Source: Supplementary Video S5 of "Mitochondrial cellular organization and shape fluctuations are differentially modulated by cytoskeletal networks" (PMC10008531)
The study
The authors use immortalized Xenopus laevis melanocytes, large thin adherent cells, and selectively perturb microtubules, F-actin or vimentin filaments. They then measure the arrangement, shape, shape fluctuations and mobility of mitochondria.

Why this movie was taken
It is the nocodazole example in a set of movies with one per condition (control, nocodazole, latrunculin-B, vimentin mutant, vinblastine), used to show representative mitochondrial trajectories. Nocodazole (16 µM, 45 min) was used to partially depolymerize microtubules. Green is EGFP-XTP, a Xenopus tau-like protein that labels microtubules; red is MitoTracker Deep Red FM, which labels mitochondria. Single merged panel, live confocal imaging, 0.60 frames/s (about 1.7 s apart), 150 frames, about 4 min in all. Pixel size 0.063 µm; scale bar 5 µm. No clock is printed. Phenylthiourea was used in culture to reduce the number of melanosomes.

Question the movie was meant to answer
How do individual mitochondria move and change shape over seconds to minutes in a cell treated with nocodazole?

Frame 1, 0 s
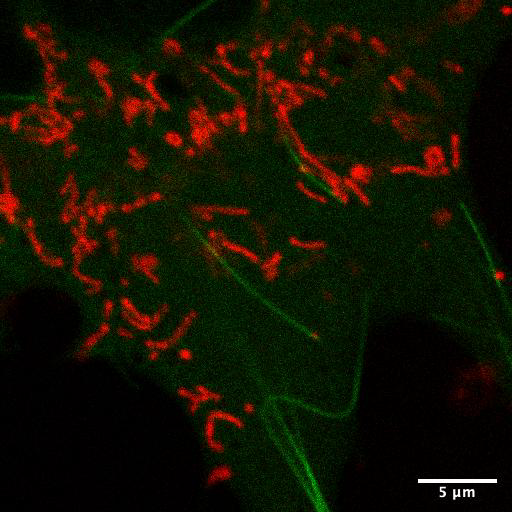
This frog melanocyte normally runs its transport on microtubules: kinesins and dynein pull mitochondria along these tracks, as they do pigment granules, while actin and vimentin networks crowd, anchor and deform the organelles. Nocodazole binds tubulin dimers and blocks their assembly, so dynamic microtubules shrink away. The experiment asks how mitochondria move and bend once most tracks are gone.

The microtubule array is already sparse. EGFP-XTP marks only a few long filaments, including a pair or small bundle running into a narrow extension of the cell and one that turns sharply near its base, while a diffuse haze fills the cytoplasm. That haze probably includes tau-like protein with no polymer left to bind, and the survivors may be a stable subset, perhaps protected by XTP itself.

The mitochondria are separate short rods, hooks, rounded bodies and tangled clumps, pointing in many directions, and most have no visible microtubule beside them. A few elongated ones still lie parallel to a surviving filament, which suggests attachment but could be simple proximity. Their MitoTracker loading suggests they held a membrane potential when stained. Without the control movie, I can't assign their shapes to the drug, and a single frame says nothing yet about movement.

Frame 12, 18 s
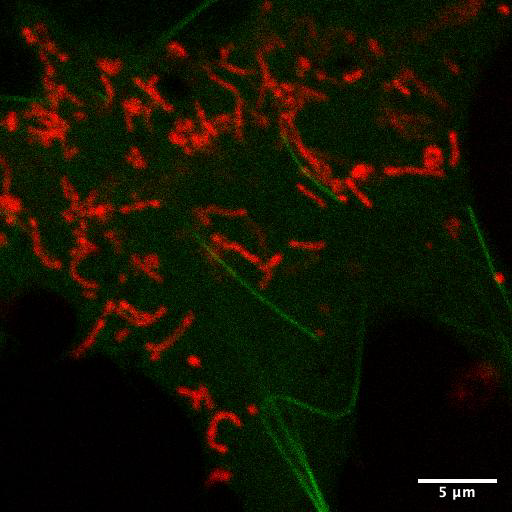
Over these 18 s the mitochondria mostly jostle, pivot and bend near where they started, and I see no long run along a track. Most traceable ones shift by less than about 1 µm. A motor pulling steadily at a few tenths of a micrometre per second would have carried them several micrometres. One small rounded mitochondrion near the cell margin drifts roughly 0.7 µm, a nearby hook curls into a rounder C, and a slightly bent central rod straightens. The drive is probably a mix of thermal motion, actomyosin agitation and brief residual motor pulls, resisted by actin and vimentin.

In the upper clump, a lobe separates and gathers beside a neighbouring rounded mitochondrion while a rod emerges, so the clump probably holds several loosely packed organelles. Regrouping or focus change is as plausible as fission.

The surviving microtubules keep their overall courses, with small lateral shifts. Long mitochondria stay beside one without sliding far along it, so proximity here is not producing transport.

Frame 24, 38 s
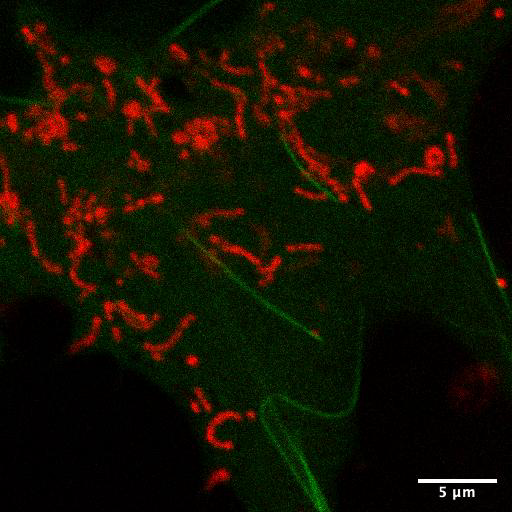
Mitochondria keep changing shape and orientation faster than they change place: over these 20 s most stay within about 1 µm of where they were. A straight rod near the right margin bows while still touching its ring-shaped neighbour. A short rod beside a surviving microtubule pivots until one end meets the filament, yet gains no directed run. Uneven pushing or pulling along a locally tethered organelle would bend it this way, probably through actomyosin and crowding, although brief motor pulls remain possible.

The upper clump draws its protruding rod in and becomes more compact and rounded, so its loosening was reversible, favouring regrouping over fission. Near the lower margin, an X-shaped body resolves into a rod and a dot, and a long rod parts near one end. Fission or the separation of overlapping mitochondria would look alike.

On the right-margin microtubule, a small mitochondrion shifts only about 0.3 µm, in the same direction as the filament's visible end recedes. Shared drift is therefore as plausible as motor-driven transport.

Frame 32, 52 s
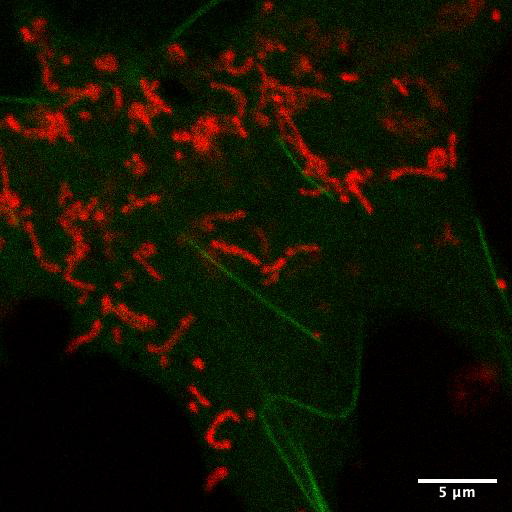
Mitochondria are still remodelling and regrouping in place rather than travelling, and over these 14 s traceable bodies mostly shift by about half a micrometre or less. In the cell centre, a formerly straight rod bends until its end meets the branched tip of a longer mitochondrion, making one continuous outline. This could be an end-to-end docking or fusion, but without evidence of shared matrix it may be only touch or overlap. Left of the nearby surviving microtubule, a compact mitochondrion gradually unfolds into a hook with a straight tail, a shape change with no visible track beside it. The upper clump loosens again, and an adjacent bent rod thins at its kink and seems to part, by fission or a tilt out of focus.

On the right-margin filament, the visible end recedes about 0.4–0.5 µm more while the attached-looking mitochondrion barely moves. That weakens my shared-drift suggestion: end shortening or loss of focus now fits better than the whole filament sliding with its cargo.

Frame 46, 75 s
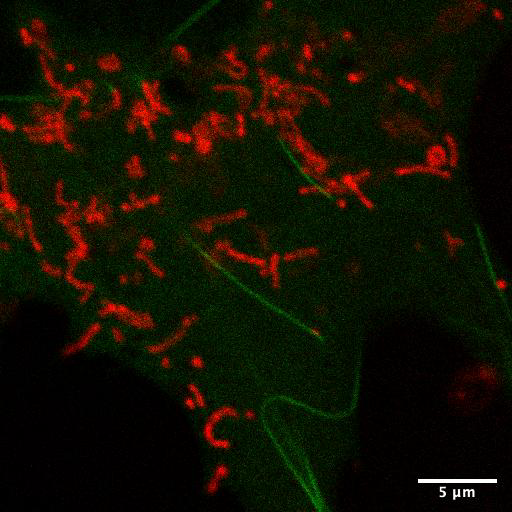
The mitochondria still exchange contacts and bend without travelling. In the cell centre, the continuous outline I described at 52 s comes apart late in this interval: the right-hand rod separates from its former branched tip, which pivots upright beside the left-hand mitochondrion. That weakens end-to-end fusion and favours touch or overlap, although the new gap itself could be fission or a segment tilting out of focus. A long mitochondrion at the left similarly develops a gap, and the bent rod beside the upper clump now has a distinct upright fragment.

Near the upper left, a short microtubule that lay alongside a small mitochondrion in the first 40 s, and was faint by 52 s, shows clearly again from about 58 s, now curved into that mitochondrion's end. The mitochondrion bows but gains no run along it. The filament may have turned or come back into focus rather than grown; brief pulling or shared bending could explain the curve. On the right-margin filament, recession slows to about 0.2–0.3 µm while its mitochondrion barely moves, so being on a track still doesn't guarantee transport.

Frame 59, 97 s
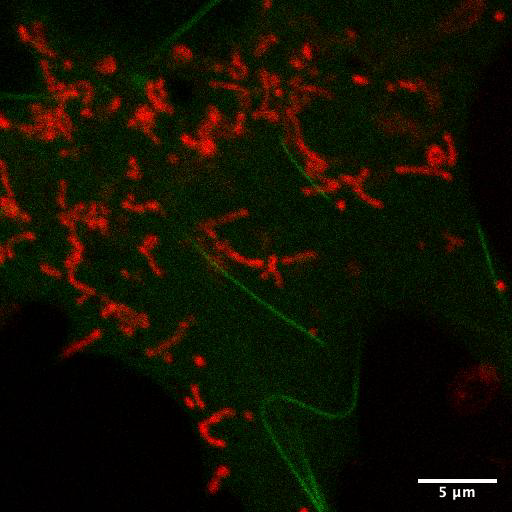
The mitochondria still mostly rearrange locally, but one now makes a larger, fast reorientation. At the left edge, a rod about 2.5–3 µm long lies lengthwise beside a clump until about 87 s, then bends and swings crosswise within about 10 s, its middle shifting roughly 1 µm to reach a neighbouring body below. A short microtubule reaches the rod's upper end beforehand, but none is visible along the path of the swing. Release from that filament, a brief motor pull or an actomyosin push on the freed end could each do this, and I can't separate them.

Near the upper left, the bowed mitochondrion loses contact with its short microtubule and shortens into a rounded body as the filament fades. That fits local tethering or shared bending, though a tilt out of focus could contribute.

In the centre, the branched tip rejoins the right-hand rod, while the mitochondrion's other end reaches the rod above. Such reversible joining again favours touch or overlap over fusion. The right-margin filament's upper end has nearly stopped receding, and its mitochondrion stays put.

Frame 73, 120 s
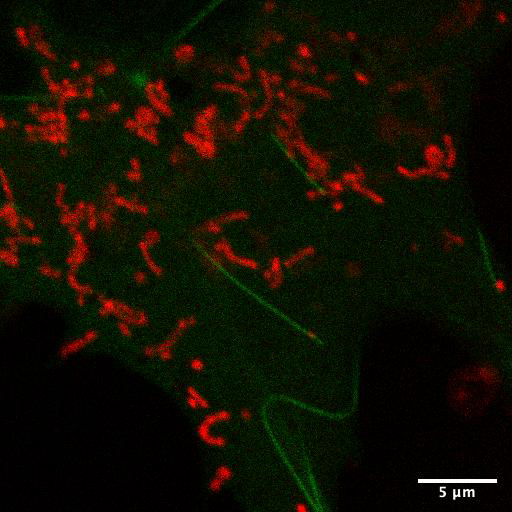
The mitochondria keep loosening and remaking contacts with no sustained run, so the 97 s joining in the cell centre was again temporary. The chain there holds for most of the interval, then comes apart late into the upper rod, the long mitochondrion, its upright former tip and the right-hand rod. Breaking at the same places again favours touch over fusion. The large upper-left clump opens into short parallel rods, suggesting several packed organelles rather than one branched one. Below it, a bent mitochondrion straightens and shifts about 0.5 µm toward a neighbouring cluster, with no clear track beside it.

The rod that swung crosswise stays that way, so it was a lasting reorientation rather than a passing wobble.

The microtubule beside the long upper-central mitochondria shifts along its own axis, mostly after about 112 s: its visible upper end gains roughly 0.5 µm while its lower end loses roughly 0.4 µm in the same direction, and the mitochondria barely advance. Lengthwise sliding, or a tilt through the focal plane, therefore fits better than growth. The right-margin mitochondrion also stays put: even beside surviving tracks, motor transport appears weak or opposed by tethering.

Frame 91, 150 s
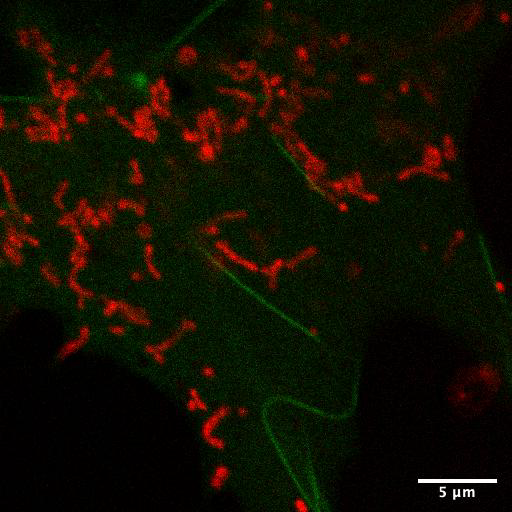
The mitochondria keep reforming contacts and bending within their neighbourhoods, still with no long run. In the cell centre, the chain comes back together joint by joint: the upright tip meets the right-hand rod by about 130 s, but the joint to the long mitochondrion closes only by about 138 s while the right-hand one loosens again, and all three are bridged from about 145–148 s. Joints that open independently at the same sites suggest partners held close together; touch remains likelier than fusion.

Near the upper left, a hazy EGFP-XTP spot, faint since about 50 s, sharpens to its brightest at 140–150 s. It could be a centrosome, a crossing or an aggregate entering focus. Beside it, one clump extends an arm until it meets a small rounded mitochondrion, while the large clump to its right opens around a gap, again suggesting folded or packed organelles. An oblique rod also appears nearby, by elongating or tilting into focus. Farther down, a rod parts from its rounded, dimmer end, so fission and defocus are both possible.

Along the lower margin, a small rounded mitochondrion drifts roughly 0.8 µm with no visible track. The right-margin mitochondrion stays put on its filament. Cytoplasmic agitation and local tethering probably still outweigh motor transport.

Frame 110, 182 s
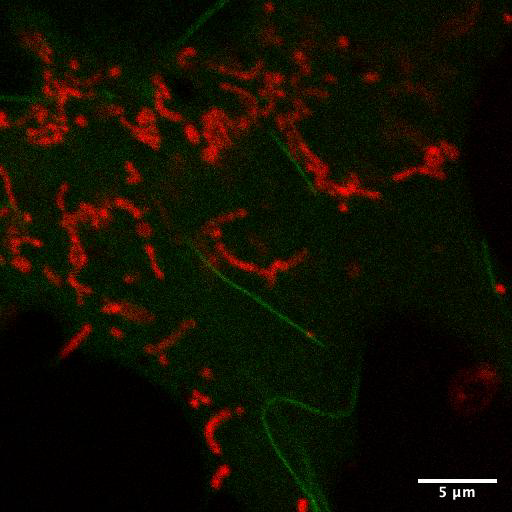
The mitochondria keep folding, unfolding and regrouping in place, still with no sustained run. Near the upper left, a loop opens over about 20 s into a hook with a trailing arm, so at least this compact form was a folded mitochondrion. Beside it, the large clump closes its gap while a rounded body on its flank separates, again fitting packed, movable organelles. The EGFP-XTP spot between them fades back almost to the surrounding haze by about 180 s, which fits a structure leaving the focal plane.

Near the right margin, a rod about 2 µm long fades between roughly 160 and 172 s without travelling. Tilting or sinking out of focus fits best, though depolarization is possible. The oblique rod that appeared by 150 s also fades, favouring focus over elongation.

The central chain opens at its right-hand joint for about 10 s, from 152 to 162 s, then rejoins and holds. On the microtubule below it, the visible lower end advances about 0.4 µm past a small mitochondrion that hardly moves, probably by growth or sliding. The right-margin filament recedes about 0.5 µm at its upper end, yet its mitochondrion also stays put, consistent with tethering or weak motor engagement.

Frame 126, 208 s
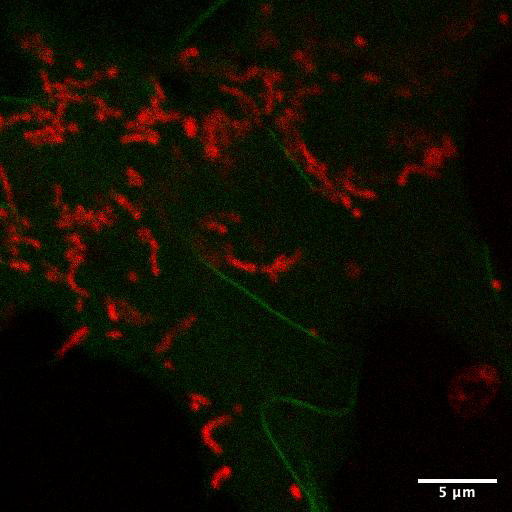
The mitochondria still mostly remodel in place, but two now move beside microtubules. At the base of the narrow extension, a small mitochondrion creeps about 1 µm along the surviving bundle toward the cell body, mostly after 190 s, while the bundle hardly shifts. Motor pulling against drag or tethers is plausible, but at roughly 0.04 µm/s, cytoplasmic drift confined along the extension could do the same. At the right margin, the mitochondrion that had long stayed put begins after about 200 s to slide along its filament toward the visible upper end, gaining about 0.3 µm by 208 s.

Near the left edge, the upright mitochondrion buckles into a zigzag and parts from the horizontal cluster by about 195–200 s; the cluster's arched arm separates later. The rod that had parted from its dim, rounded end rejoins it by 200 s, so that earlier gap was probably not lasting fission.

Beside the upper-central microtubule, the tangled end opens into roughly parallel rods, one reaching farther along the same axis. In the central chain, the long mitochondrion's left part dims into haze, probably by tilting out of focus rather than fragmenting.

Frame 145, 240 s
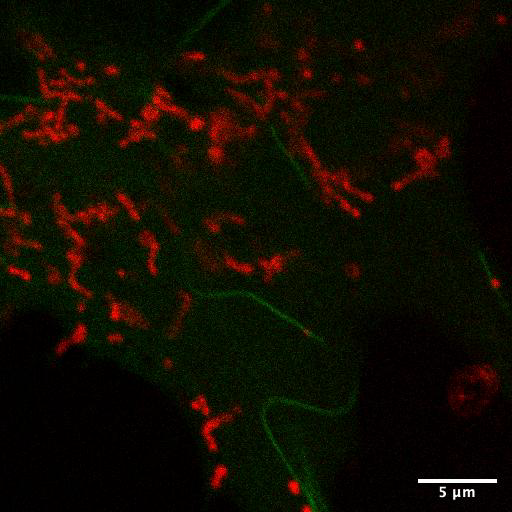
The largest movement this time is in a track. The surviving microtubule below the central chain buckles: nearly straight at 208 s, it kinks by 212 s, and the kink sits roughly 2 µm off its old course by about 230 s, while the lower part holds. Microtubules are too stiff for thermal motion to bend them this far, so motors, cytoplasmic flow or actomyosin probably load it; in epithelial cells, dynein bends microtubules against transient pinning points [PMC4790857]. A faint limb beyond the kink then fades, so its apparent upper end was probably never its true tip, a caution for my earlier readings of filament ends. Nearby, an oblique rod turns upright until its upper end reaches the kink, suggesting linkage or shared flow. The small mitochondrion on the straight part moves only about 0.4 µm.

Over the same seconds the right-margin mitochondrion runs along its filament, reaching about 1 µm from its 198 s position by 218–220 s, pauses about 10 s, then slips back 0.5 µm by 235 s. This start, pause and reversal at up to about 0.08 µm/s looks like brief motor activity, although the filament also shifts sideways.

In the narrow extension, a second mitochondrion enters view while the first creeps about 0.3 µm and stops. At the left, the zigzag mitochondrion rejoins the horizontal cluster above it by about 230 s. A short rod turns, then vanishes between 223 and 230 s, probably leaving focus.

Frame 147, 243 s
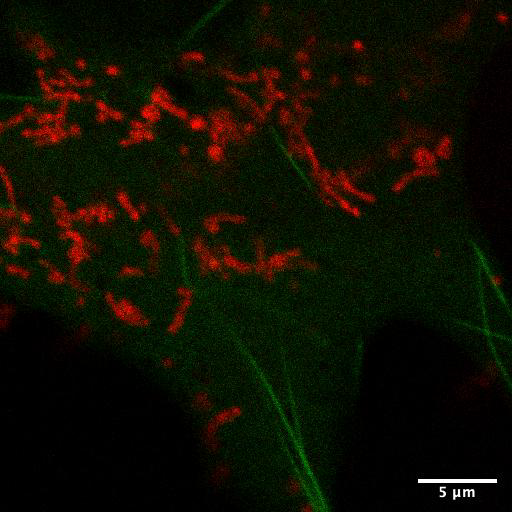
The cell has not rebuilt its microtubules here. The confocal plane has shifted, exposing another layer in the lower half of the cell. Between 242 and 243 s, straight filaments roughly 8–13 µm long appear in the narrow extension and along the right margin, while the buckled and sharply turning ones vanish. In other cells, microtubules grow at tenths of a micrometre per second, so growth cannot explain this, least of all in nocodazole.

Above the central chain, mitochondria and filaments look as they did 1.7 s earlier, so the plane probably moved partway through scanning this image. From the chain downward the layer is new: the mitochondria along the lower margin dim while the oblique rod and a nearby blurred, spindle-shaped body sharpen. A bright body takes the place of the chain's hazy left part, which fits my 208 s reading of lost focus over fragmentation. The right-margin mitochondrion only dims, so it need not have left its track.

This corrects my picture of the array: the filaments I called survivors were only those in one thin plane, and mitochondria with "no visible track" may have had one just above or below. The local, mostly non-directed movements still stand, but missing tracks are a less certain cause.

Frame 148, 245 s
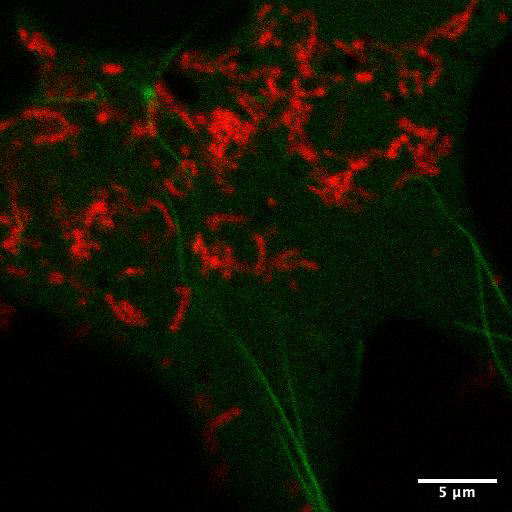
The cell did not fuse or relocate its mitochondria in 1.7 s. The upper part now shows the other layer too, where mitochondria lie more densely, as long chains, branched-looking tangles and a crowded clump, filling nearly half as much area again as in the previous plane. Below the central chain, where the new layer was already in view, the spindle-shaped body, the upright rod and the filaments in the narrow extension hardly move, so true motion over this interval is small.

Microtubules also extend farther than they seemed to. The right-margin filament continues up to a mitochondrial cluster, and the lower-left one bends upward past a curved mitochondrion. Near the upper left, filaments meet at a compact EGFP-XTP focus, close to where a similar spot brightened and then faded between about 50 and 180 s. It is possibly the centrosome, but a bundle, crossing point or aggregate would look similar. Some separate rods seen earlier may therefore have been slices through a deeper, connected or tangled population.

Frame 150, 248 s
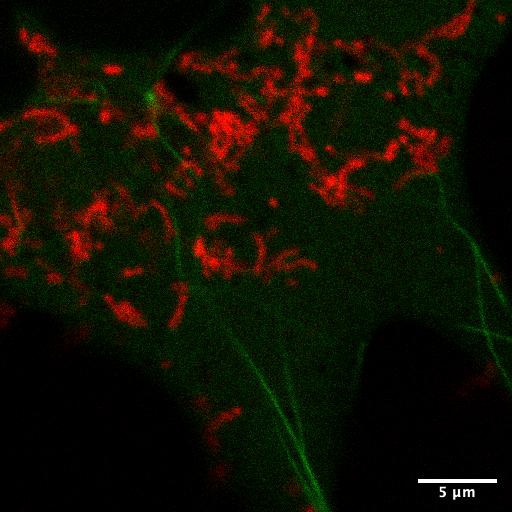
Now that the plane holds steady, the denser mitochondrial population seems to stay in place, with only slight flexing over these 3 s. The central tangle keeps its main joins, though a strand below its branch point opens into two closely spaced lines and a gap becomes clearer in the neighbouring clump. Packed organelles shifting slightly, or small tilts through focus, could explain both.

The clearest motion is again in a track. The upper part of the right-margin microtubule swings outward by roughly 0.6–0.8 µm in successive steps, sharpening a bend lower down while the part below holds. Its visible end stays against the mitochondrial cluster, which barely moves, so the filament probably bends under cytoplasmic, actomyosin or motor forces without dragging the cluster along.

The EGFP-XTP focus dims and shifts about 0.3 µm, leaving its identity unresolved. The movie ends too soon to tell whether these deeper mitochondria make longer runs.

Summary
In this frog melanocyte, mitochondria are moved by motors on microtubules, jostled by cytoplasmic forces, and restrained by crowding and tethers. Under nocodazole, EGFP-XTP marked only a few long filaments in the first imaged plane. From 0 to 240 s, most mitochondria bent, pivoted and regrouped within about 1 µm. A central chain repeatedly joined and parted (52–182 s), so its contacts were probably touch rather than lasting fusion. One rod swung crosswise within 10 s (about 87–97 s). One small mitochondrion crept about 1 µm beside a bundle (182–208 s), and another, long parked on the right-margin filament, moved about 1 µm along it (198–218 s), paused, then came half-way back by 235 s. Between 210 and 230 s, a microtubule buckled about 2 µm sideways, showing that forces were acting on the tracks themselves.

At about 243 s the focal plane jumped partway through an image. The new layer held more filaments and denser, chained mitochondria, so the sparse array and separate rods partly reflected a thin slice of a cell type about 3 µm thick [PMC6013701]. By 248 s, a marginal filament was swinging outward there.

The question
The movie answers it partly. Over seconds, individual mitochondria bend, curl, unfold and pivot; over minutes, most stay near their starting place. Comparing 0, 52, 150 and 240 s shows this best. No sustained long run appeared: the clearest directed moves covered only about 1 µm, at roughly 0.04–0.05 µm/s on average. Fission and fusion cannot be separated from touching, overlap or tilting out of focus. Frames from 243 s cannot be joined to earlier trajectories, and the last few seconds are too short to characterise the deeper mitochondria. In the authors' untreated example, microtubules form a dense array, and one rod advanced about 3.5 µm along a bundle in some 45 s, farther than any followed here. That fits reduced transport under nocodazole, but one cell of each cannot establish it.

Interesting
A parked mitochondrion that restarts: the right-margin mitochondrion drifted less than 1 µm in about 190 s, then moved along its filament and partly reversed as another microtubule was buckling. Its motors may have engaged briefly, or both events may share a cytoplasmic flow; the small central mitochondrion beside a filament stayed within about 0.8 µm throughout. I'm confident of the excursion, not the cause. Test by imaging in 3D, pulling with optical tweezers, and disrupting vimentin or mitochondrial motor adaptors.

A lasting sharp bend: one filament near the narrow extension kept its tight turns from 0 to 240 s while another buckled. Crosslinking or confinement may hold it, or XTP may have altered the lattice; the persistence is clear, the cause is a guess. Test by laser-cutting it to see whether it straightens, and by labelling tubulin without XTP, plus vimentin and actin.

The EGFP-XTP focus: a spot near the upper left is hazy from about 50 s, brightest at 140–150 s and nearly gone by 180 s; filaments meet a similar focus about 1 µm away at 245–248 s. It could be a centrosome that drifts through focus and retains or nucleates microtubules, or a crossing or aggregate. My confidence is low. Test with γ-tubulin labelling and EB-comet imaging after nocodazole washout.

